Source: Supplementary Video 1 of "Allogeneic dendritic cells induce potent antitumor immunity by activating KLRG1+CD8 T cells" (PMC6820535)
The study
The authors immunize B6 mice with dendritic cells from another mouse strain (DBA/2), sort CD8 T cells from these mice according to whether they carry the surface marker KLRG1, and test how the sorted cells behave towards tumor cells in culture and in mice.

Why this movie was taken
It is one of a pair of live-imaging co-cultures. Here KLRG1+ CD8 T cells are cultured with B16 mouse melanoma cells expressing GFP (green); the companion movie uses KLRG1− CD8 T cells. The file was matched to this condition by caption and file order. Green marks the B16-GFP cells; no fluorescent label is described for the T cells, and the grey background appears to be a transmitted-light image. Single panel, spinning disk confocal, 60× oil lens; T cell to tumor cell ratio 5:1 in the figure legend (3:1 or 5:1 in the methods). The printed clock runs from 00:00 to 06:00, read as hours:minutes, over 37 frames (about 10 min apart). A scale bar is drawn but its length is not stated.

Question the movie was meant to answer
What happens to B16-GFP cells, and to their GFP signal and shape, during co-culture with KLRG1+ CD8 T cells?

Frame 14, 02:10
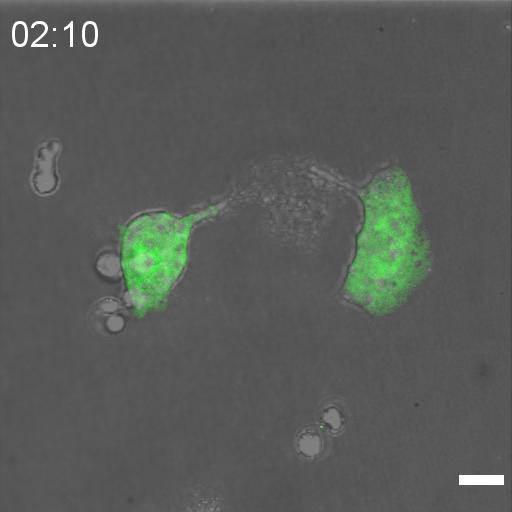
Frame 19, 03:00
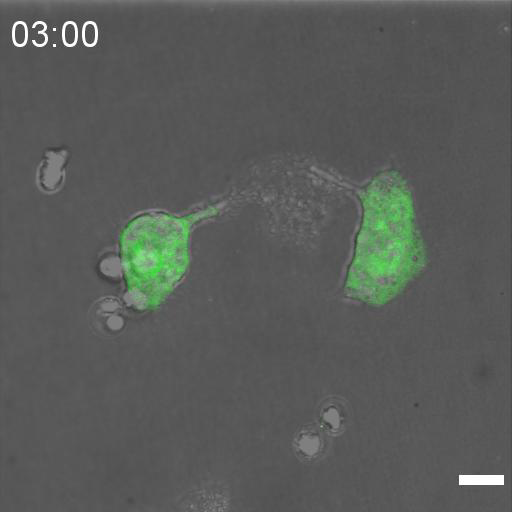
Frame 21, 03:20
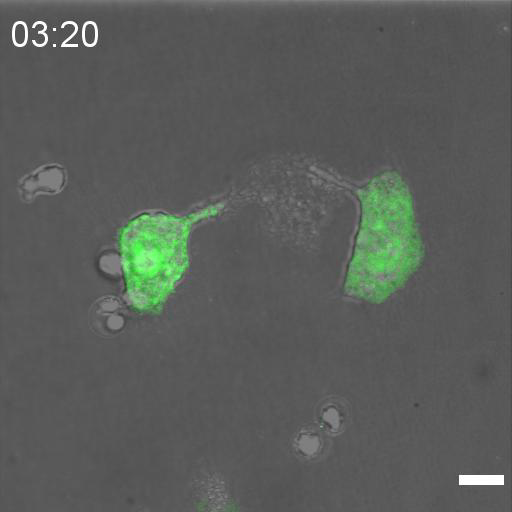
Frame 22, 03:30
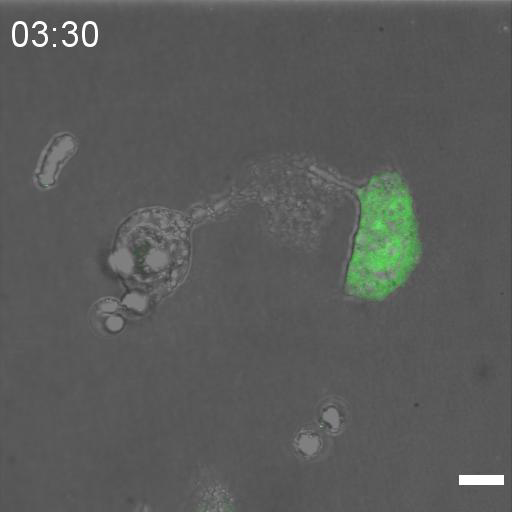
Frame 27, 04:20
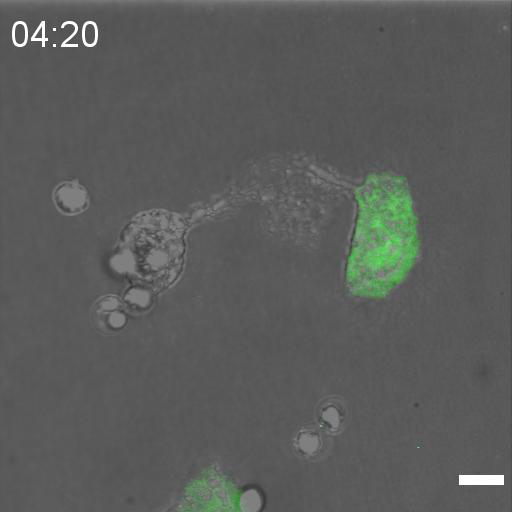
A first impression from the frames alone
The second target lyses almost four hours after its only visible T cell contact ended. Seen: the roaming T cell is gone by 02:00. The melanoma cell contracts, spreads again from 04:30, then loses all visible GFP between 05:40 and 05:50 with no T cell visible on it. The lower melanoma cell, which a round cell has touched since at least 04:00, keeps its GFP. Visible contact therefore does not predict which cell dies. Inference: a soluble factor, an unseen T cell above the plane, slow death signalling after the early contact, or local stress could be responsible.

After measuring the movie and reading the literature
Tumor cell dies hours after T cell leaves
In one filmed case, a melanoma cell that a T cell had crawled over for almost two hours burst nearly four hours after that T cell was last seen on it, which fits known slow T cell killing better than killing without contact, although the cause was not tested.

The cause of this death could not be tested: there is no T-cell-free movie, no T cell label, no blockade on tracked cells, and only two lysis events, of which one shows the gap.

What is seen holds up. A T cell sits on the right melanoma cell in 12 of 12 frames to 01:50 and in 0 of the 25 that follow. A body like the defocused one floating elsewhere at 04:10 would have been found: pasted onto this cell it scores 8.0-8.6, while the cell itself scores at most 1.8. A fainter one, at the level of frame 15 (1.9), would not. The cell shrinks 19% from 01:50 to 03:40, re-spreads 14%, then loses all displayed GFP between 05:40 and 05:50 as its structure turns granular. The lower cell stays green, so the channel was not lost. The gap from last seen contact is 3 h 50 min to 4 h.

The wider claim, that visible contact does not predict which cell dies, is not supported. The right cell was touched at length first. The left cell died with T cells on it. The touched survivor is partly out of view and followed for 2 h, too short to count against a slow process.

The best reading is slow killing started by the earlier contact (about 60%). The source paper implicates FasL and granzyme B in bulk killing of EL4. Fas killing can build up slowly from transient contacts in NK cells, sublethal hits add up in B16, and B16-GFP cells take a mean of 164 min from rounding to GFP loss. With KLRG1-negative T cells, 0 of 2 starting cells lysed.

Several results count against it. The cell re-spread before lysis. The lag exceeds the published 1-3 h windows. Shrinkage is not specific to dying: one companion cell shrank 42% and recovered around division, and the right cell had already lost 8% during contact. A brief contact between 10-min frames, a T cell far above the plane, or light damage remain possible.

Fig 5a of the source paper shows this cell's loss, and the text says only that killing occurs within 6 hours. Contact timing is not mentioned. The nearest known work, PMC8410835, leaves as new only the length of the lag and the re-spreading, in one cell. Labelled T cells, full volumes at 1-2 min intervals, T-cell-free wells and blockade on tracked B16 cells would decide it.

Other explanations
1. Missed later contact, about 15%. For: 10-min sampling; FasL-type contacts under 4 min are described for NK cells; a very defocused body would be missed. Against: 0 of 25 frames show one, and a body like that of frame 26 would have been found.
2. Spontaneous or light-induced death, about 13%. For: no T-cell-free movie; both lysing cells were imaged from the start; the only control is 2 starting cells. Against: neither of those lysed over the same number of frames; light dose is not stated.
3. Soluble agent, or particles left behind by the T cell, about 9%. For: T cells can leave active particles. Against: the lower cell survives in the same medium; the dying cell had been touched.
4. Damage passed along the fibre between the two cells, about 2%. For: the fibre persists. Against: deaths 2 h 20 min apart.
5. Display or focus artefact, under 1%. Against: the lower cell stays green while the right cell's structure changes.

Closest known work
Nearest: PMC8410835 (passages read): CTL on B16F10/OVA; contact-to-death lag 1.8 +/- 1.5 h in MEC-1/OVA, 1-2 h from last perforin event to death in B16F10/OVA, sublethal hits add up. Same: melanoma dying after contacts, with a lag. Left as new: one case of about 4 h after the last seen contact, with re-spreading before lysis, with alloDC-induced KLRG1+ cells.
PMC13670589 (passages read): OT-I on B16-OVA-GFP, multi-hit damage, about 164 min from rounding to GFP loss. No lag after detachment in the passages read.
PMC5216932 (passages read): NK FasL killing of adherent U-2 OS is slow and built from transient contacts. Different effector and target.
PMC10837176 (passages read): CAR T cells; engagement, detachment, then apoptosis; Fas slower than granzyme.
PMC7386628 (passages read): simulated multi-hit, delayed-onset killing.
PMC8873490 (passages read): particles left behind, proposed delayed killing.
PMC4011687 (passages read): little bystander killing of keratinocytes.

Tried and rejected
Hidden T cell: none in focus or moderately defocused; strong defocus not excluded. Shrinkage as a death marker: rejected as specific, because a dividing companion cell shrank 42% and recovered. Grey texture as an early death sign: 3.4 to 5.7 in the right cell by frame 23, but it follows shrinkage and carries codec noise, and it does not rise further before lysis. GFP brightening before loss: clear in the left cell (58 to 79), weak in the right (40 to 47, after a dip), so not a rule. Small body above the right cell from frame 35: much smaller than a T cell and not touching, unidentified. Top-left cell: leaves the field with T cells beside it, fate unknown.

